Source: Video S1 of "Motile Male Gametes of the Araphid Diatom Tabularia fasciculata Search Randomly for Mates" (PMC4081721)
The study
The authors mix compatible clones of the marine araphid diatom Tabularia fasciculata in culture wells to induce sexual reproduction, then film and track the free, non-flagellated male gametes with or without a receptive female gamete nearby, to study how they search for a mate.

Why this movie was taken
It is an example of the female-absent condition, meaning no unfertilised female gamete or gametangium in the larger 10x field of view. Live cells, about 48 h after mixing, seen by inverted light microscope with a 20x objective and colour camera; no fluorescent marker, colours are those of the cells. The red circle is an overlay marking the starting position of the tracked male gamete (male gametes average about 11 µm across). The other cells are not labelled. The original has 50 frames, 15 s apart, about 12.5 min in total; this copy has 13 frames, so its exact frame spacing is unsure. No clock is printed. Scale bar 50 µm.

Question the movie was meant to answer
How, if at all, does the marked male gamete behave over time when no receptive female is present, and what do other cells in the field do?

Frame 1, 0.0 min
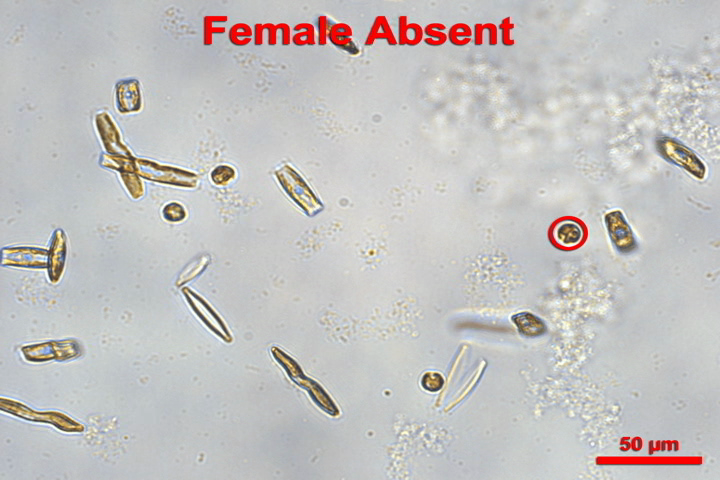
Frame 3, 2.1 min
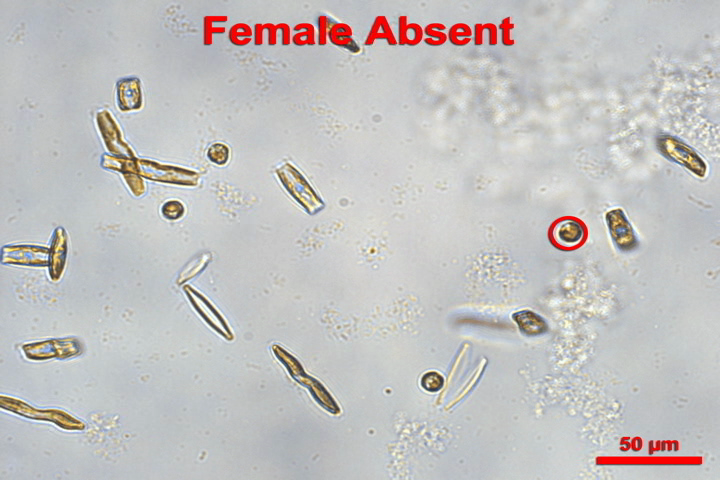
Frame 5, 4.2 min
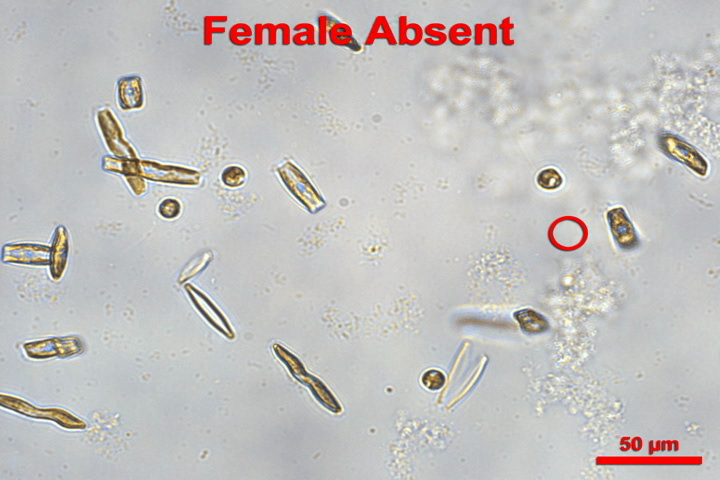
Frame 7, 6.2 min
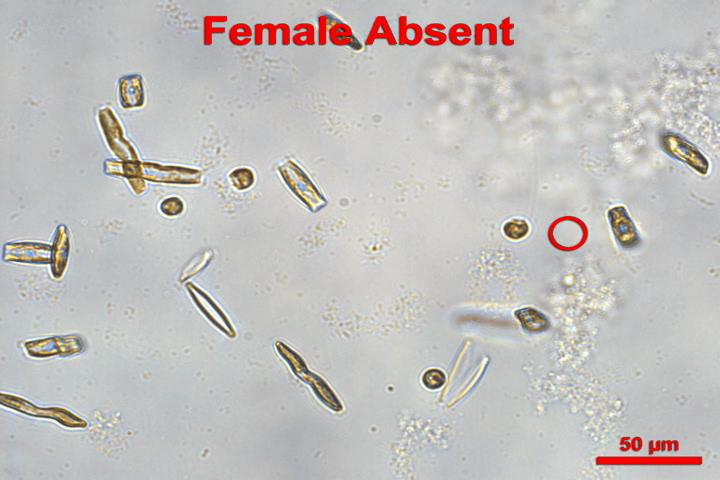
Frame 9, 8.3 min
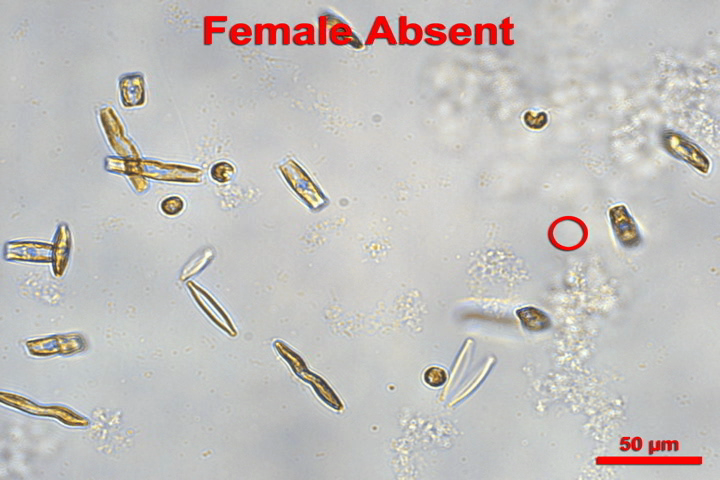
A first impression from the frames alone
The gamete appears to probe a walled cell with a thread, then leaves it. Seen: at 4.2 min a thread points away from the walled neighbour; at 5.2 min one points toward the neighbour's near end and the gamete outline looks angular. By 6.2 min the gamete is about 30 µm away at a sharp angle to that thread, and the walled cell has not been displaced with it. Inference: males may test surfaces by touch and release those that are not receptive, so that searching includes contact sampling at a distance. Contact and release are not resolved, and one event cannot show discrimination.

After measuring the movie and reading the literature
Diatom gamete's thread points at a bystander cell
A crawling diatom male gamete throws a thread that fades out just short of a walled bystander cell and a minute later is 32 µm away, but touch was not seen and the same gamete throws threads in other directions too, so this fits already known, undirected thread-throwing.

Two tests that the idea needs came out badly or cannot be run. Contact was tested and not found: the frame-6 thread is the strongest of 13 frames on its line for 14 µm, then is lost in the walled cell's halo. Discrimination cannot be tested, because neither movie has a receptive female in its 20x field.

Male gametes of the diatom Tabularia have no flagella and move by throwing out and pulling in fine threads. The first reader saw a thread point at a walled bystander before the gamete left, and suggested that males test surfaces by touch.

What was described is there. With drift removed and the other frames subtracted, a thread points away from the walled cell in frame 5 and towards its near end in frame 6. Contrast in frame 6 is 6.5 grey levels against 1.0-3.2 on the same line in all 12 other frames. By frame 7 the gamete has moved 31.6 µm, 101° off that thread. The walled cell has not moved by more than 0.16 µm. The thread appears to stop 2-3 µm short of the wall, beside granules that were already there.

The meaning is less secure. Of three threads on this gamete, one points at the walled cell. The cell fills 24-28° of the gamete's horizon, so three random throws would include it about one time in five. The third thread, in frame 7, was not listed. The gamete next moves 53.4 µm and stops 0.9 µm from the by-eye tip of that thread. I infer that it reeled itself in; nothing there looks like a female. That is one of three threads: the other two tips were 36.6 and 45.1 µm from the next position. Two unmarked males also have threads pointing elsewhere.

The simplest reading is undirected throwing of threads, some of which catch. Selective release is not excluded, but rests on one event with neither touch nor release seen, and only every fourth original frame is available.

The source paper describes pseudopodial jumps, random search and one long pseudopodium in this gamete. All nine figures were opened; they show movement statistics, never a thread or a contact. The nearest opened paper, PMC3202595, already reports in Pseudostaurosira that sticky threads catch objects, that throwing is probably random, and that males leave dead eggs but not living ones. What is left is one possible touch of a walled cell in Tabularia. The 2012 Protist paper on Tabularia motility was not found and may contain it.

The decisive check is the full 15 s movies: count thread contacts with walled cells, debris and females, and ask whether reeling follows equally often.

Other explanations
1. Contact sampling with selective release of a non-receptive cell (about 5%). For: one thread points at the near end and the gamete leaves at 101° to it. Against: 1 event, contact not detected over the last few µm, release unseen, no female comparison, and the next move looks like reeling to a non-female anchor.
2. Unselective touch and slip, versus no touch at all: both are sub-cases of the best explanation and cannot be separated. For touch: the line grazes the near end and the bright halo could hide the last µm. For no touch: signal lost beyond 14 µm, granules already at the end, part of the cell out of focus.
3. A thread pushed the gamete away while extending, or an unseen thread in between pulled it lower-left (about 12%). For: PMC3202595 says threads can move objects either way, and about three original frames are missing in each gap. Against pushing: the move is 101° from the thread, not 180°.
4. Optical or compression artefact (about 2%). Against: contrast 6.5 against at most 3.2 in 12 of 12 other frames.
5. Water flow (about 1%). Against: the walled cell moved at most 0.16 µm and the other gametes did not follow.

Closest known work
Nearest: PMC3202595 (opened), Pseudostaurosira trainorii. Same: threads up to 84 µm, sticky, catching and drawing objects; the gamete is drawn to a large object or other cell its thread attaches to; threads probably thrown at random, with near misses; males leave dead eggs after a few minutes, never living eggs. Differs: another genus, and the thing left was a dead egg in contact with the gamete. Left as new: only one thread pointing at, and perhaps touching, a walled cell in Tabularia.
PMC5558960 (opened), plagiogrammacean diatoms: free males move randomly with one to three pseudopodia. Differs: nothing on non-target cells in the passages read.
PMC4081721 (source, opened): same movie.
Davidovich et al. 2012, Protist, on Tabularia motility: searched by title and not found, not read; it may already contain this.

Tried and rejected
Contact test: thread signal in steps towards the wall; lost beyond 14 µm. Angular scans: the radial one found only the frame-6 thread, missing two visible threads, so its negatives were not used; the flexible one gave 5.7, 5.8 and 6.7 in frames 5-7 against 2.4-3.7 in other frames, but below its null's 95th percentile of 6.8, which included cell edges. Random-line nulls: frame-5 and frame-6 threads fell below the 99th percentiles (38.9 and 9.9), frame 5 also below the 95th (14.3); frame 7, 4.9 against a 95th of 4.6 and 99th of 7.0. These nulls also crossed objects, so the same line in other frames was preferred. S2 frame-10 line: 3.2, inside the other frames' range (0.8-16.8), so seen by eye only. Tugging of the walled cell: none above 0.16 µm. Six literature searches returned no report of thread contact with vegetative cells in Tabularia.

